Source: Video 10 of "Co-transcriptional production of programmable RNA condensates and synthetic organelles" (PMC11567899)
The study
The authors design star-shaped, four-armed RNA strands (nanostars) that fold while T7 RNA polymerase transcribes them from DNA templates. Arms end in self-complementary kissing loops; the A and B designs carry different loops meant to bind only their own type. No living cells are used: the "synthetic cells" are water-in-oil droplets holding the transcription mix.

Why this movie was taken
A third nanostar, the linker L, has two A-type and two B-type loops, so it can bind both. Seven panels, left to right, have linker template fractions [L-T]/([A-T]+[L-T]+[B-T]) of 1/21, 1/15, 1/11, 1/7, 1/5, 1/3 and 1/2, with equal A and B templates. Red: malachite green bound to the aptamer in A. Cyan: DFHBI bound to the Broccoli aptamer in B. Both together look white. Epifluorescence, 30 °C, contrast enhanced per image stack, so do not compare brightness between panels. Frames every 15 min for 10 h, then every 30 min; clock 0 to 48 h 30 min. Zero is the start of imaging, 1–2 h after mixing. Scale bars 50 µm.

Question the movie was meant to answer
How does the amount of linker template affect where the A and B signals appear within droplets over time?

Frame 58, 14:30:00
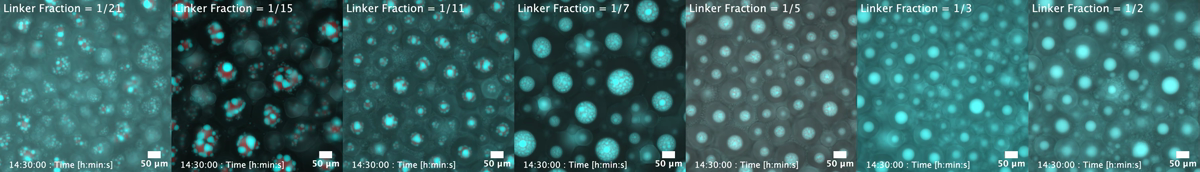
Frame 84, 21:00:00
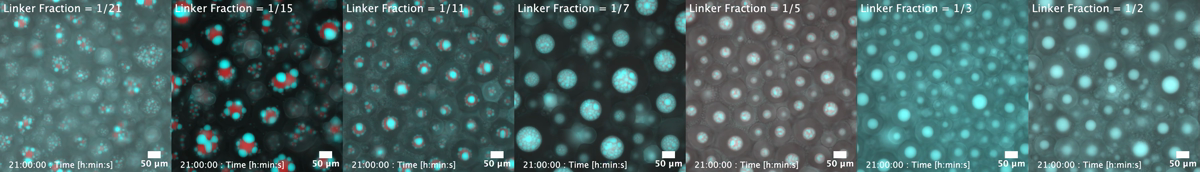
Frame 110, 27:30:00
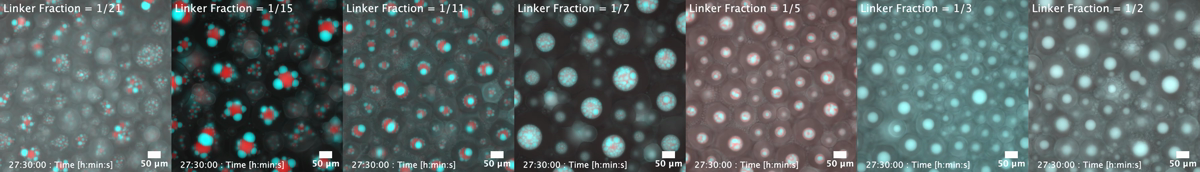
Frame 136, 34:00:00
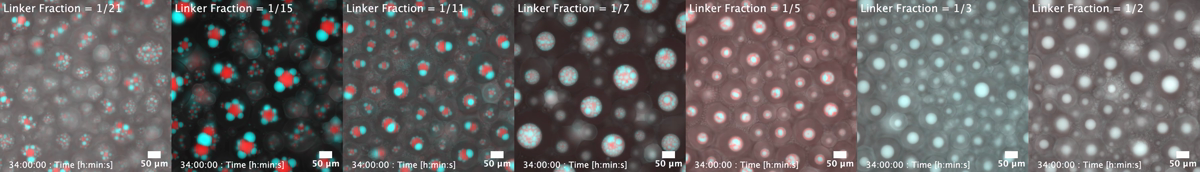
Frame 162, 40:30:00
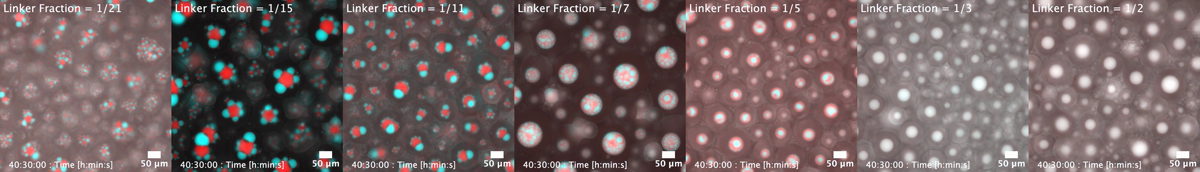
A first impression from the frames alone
One ordering of surface tensions could explain both B lobes outside A at low linker and B cores inside A at 1/5. Seen: at 1/15 the B lobes stay nearly spherical while the A centre is angular and looks indented where each lobe sits. At 1/5, B ends as a compact core with A around it. Inference: B may have the higher tension against the dilute phase at every linker level. L would then only need to lower the A-B tension. While A-B contact is costly, B stays partly wetted and protrudes. Once that cost falls below the difference between the B and A surface tensions, A should spread over B. This is an ordinary wetting transition, and it weakens my summary's suggestion that L switches which phase tolerates the dilute phase better. Blur and late-rising A signal limit how well the interface curvature can be judged here.

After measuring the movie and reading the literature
Falling A-B tension, but shells not fully wetted
Rounded B blobs stick out of a dented A body at low linker and a B core sits inside an A shell at 1/5 linker; the paper already explains this by a falling A-B boundary tension with A having the lower surface tension, but B patches still cover the outside of the 1/5 shells, so full spreading of A over B is not shown.

The test that would settle this idea, whether A's spreading tendency over B changes sign between 1/11 and 1/5, could not be run, and one observation goes against its simplest form. In the 3D movie every 1/5 body that can be resolved by eye, one large and about ten small, still has B patches exposed on its outer surface. If A completely wetted B at equilibrium, none should be exposed.

The shapes themselves are real. At 1/15, 14 B lobes are rounder than 8 A bodies (circularity 0.85 against 0.74), and at 1/11, 13 B lobes than 25 A bodies (0.85 against 0.78). Crowding of small lobes around a large A centre contributes; a single confocal ring of similar-sized alternating bodies at 1/15 shows the difference too, by eye. At 1/11 the main A-B face is nearly flat. At 1/5 cyan becomes concentrated in the core, the ratio to red rising from 1.11 to 2.61, above 1 in 14 of 14 bodies; mixed controls end at 1.04 and 1.16.

Does one ordering of tensions suffice? It is consistent, not proven. Where A, B and water meet, the local angles rank the tensions. At 1/7, 16 of 17 bodies give B the higher tension (median apparent ratio 1.19), with the same sign in 12 of 13 to 16 of 16 bodies under other thresholds. Simulated lobes show that the method pushes the ratio down rather than up, so the ranking looks sound but its size does not. The A-B tension is not reliably recovered, so its fall with linker remains inferred. Nothing was measured reliably at 1/15, 1/11 or 1/5; angles on the oblique 1/11 rendering scattered both ways. "At every linker level" is therefore untested.

Kinetics clearly matter. The 1/5 core appears by coarsening inside bodies where A and B are already together, not by A visibly climbing over B. At 1/11 A and B centres move apart, 0.13 to 0.50 radii, which could be retraction or rolling.

None of the main account is new. The source paper attributes the series to A-B tension falling with linker, gives gamma_A < gamma_AB < gamma_B for the Russian doll, supports gamma_A < gamma_B by melting temperatures, and calls the outer B domains metastable. The stricter engulfment inequality is standard and printed for protein-RNA condensates (PMC7870978). What remains is a rough angle ranking at 1/7 that agrees with the authors, and a reminder that the 1/5 shell is not evidence of complete wetting.

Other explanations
1. Kinetic arrest and order of demixing mainly set the layout (about 25%). For: exposed B on all resolved 1/5 bodies, cavities at 1/7, mu/gamma 127 and 152 s/um; the paper calls these features metastable. Against as sole cause: cores become centred in the movie, median offset 0.018 R.
2. L swaps which phase tolerates the dilute phase (about 7%). For: none measured; not excluded because gamma_A and gamma_B at 1/5 and 1/15 are unmeasured. Against: B above A in 16/17 bodies at 1/7, by eye in one body at 1/11.
3. Number and size of lobes alone dents A (about 5%). For: true confound in the movie. Against: one similar-sized ring at 1/15; 1/7 angles.
4. Blur, overlap or late A signal (about 3%). Against: confocal sections and 1/2 control 1.04.
Separately, the 1/11 rise in offset may be A retracting or stacked pairs rolling sideways; not distinguishable here.

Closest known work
Nearest: PMC11567899 (source, opened): same shapes, same falling gamma_AB account, same gamma_A < gamma_B. PMC7870978 (opened): protein-RNA condensates move between complete, partial and no engulfment with composition; contact angles, Neumann relation and the exact engulfment inequality are given; no designed linker. PMC11289419 (opened by keyword): orthogonal RNA nanostar condensates; no engulfment passage came up. PMC12232295 (not opened, search text only): interfacial protein controls coacervate wetting. The source's ref. 57 (DNA nanostars with linker) was not found or read. Left as new: only the rough 1/7 angle ranking, which agrees with what the paper infers.

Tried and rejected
A check crashed. A check cut into A bodies, with 62% of 168 junctions having B wider than A (ratio 1.29), and was discarded for poor segmentation and poor synthetic recovery. A check pooled 623 non-independent junctions (ratio 1.23); replaced by per-body counts. Its flat-face synthetics read 0.91 for a true 1.0 and 0.82 for 0.7. Angles on the 1/11 rendering scattered from 0.26 to 1.88, 6 of 11 junctions below 0.8, i.e. often A above B; the view is an oblique perspective, so they are not used, but they give no support. By-eye 1/11 ratio near 1.3 is one object. My earlier spreading coefficient of about -0.7 gamma_A is withdrawn as a number because gamma_AB is poorly recovered. Core:rim at 1/11 does not suit two-lobed bodies.

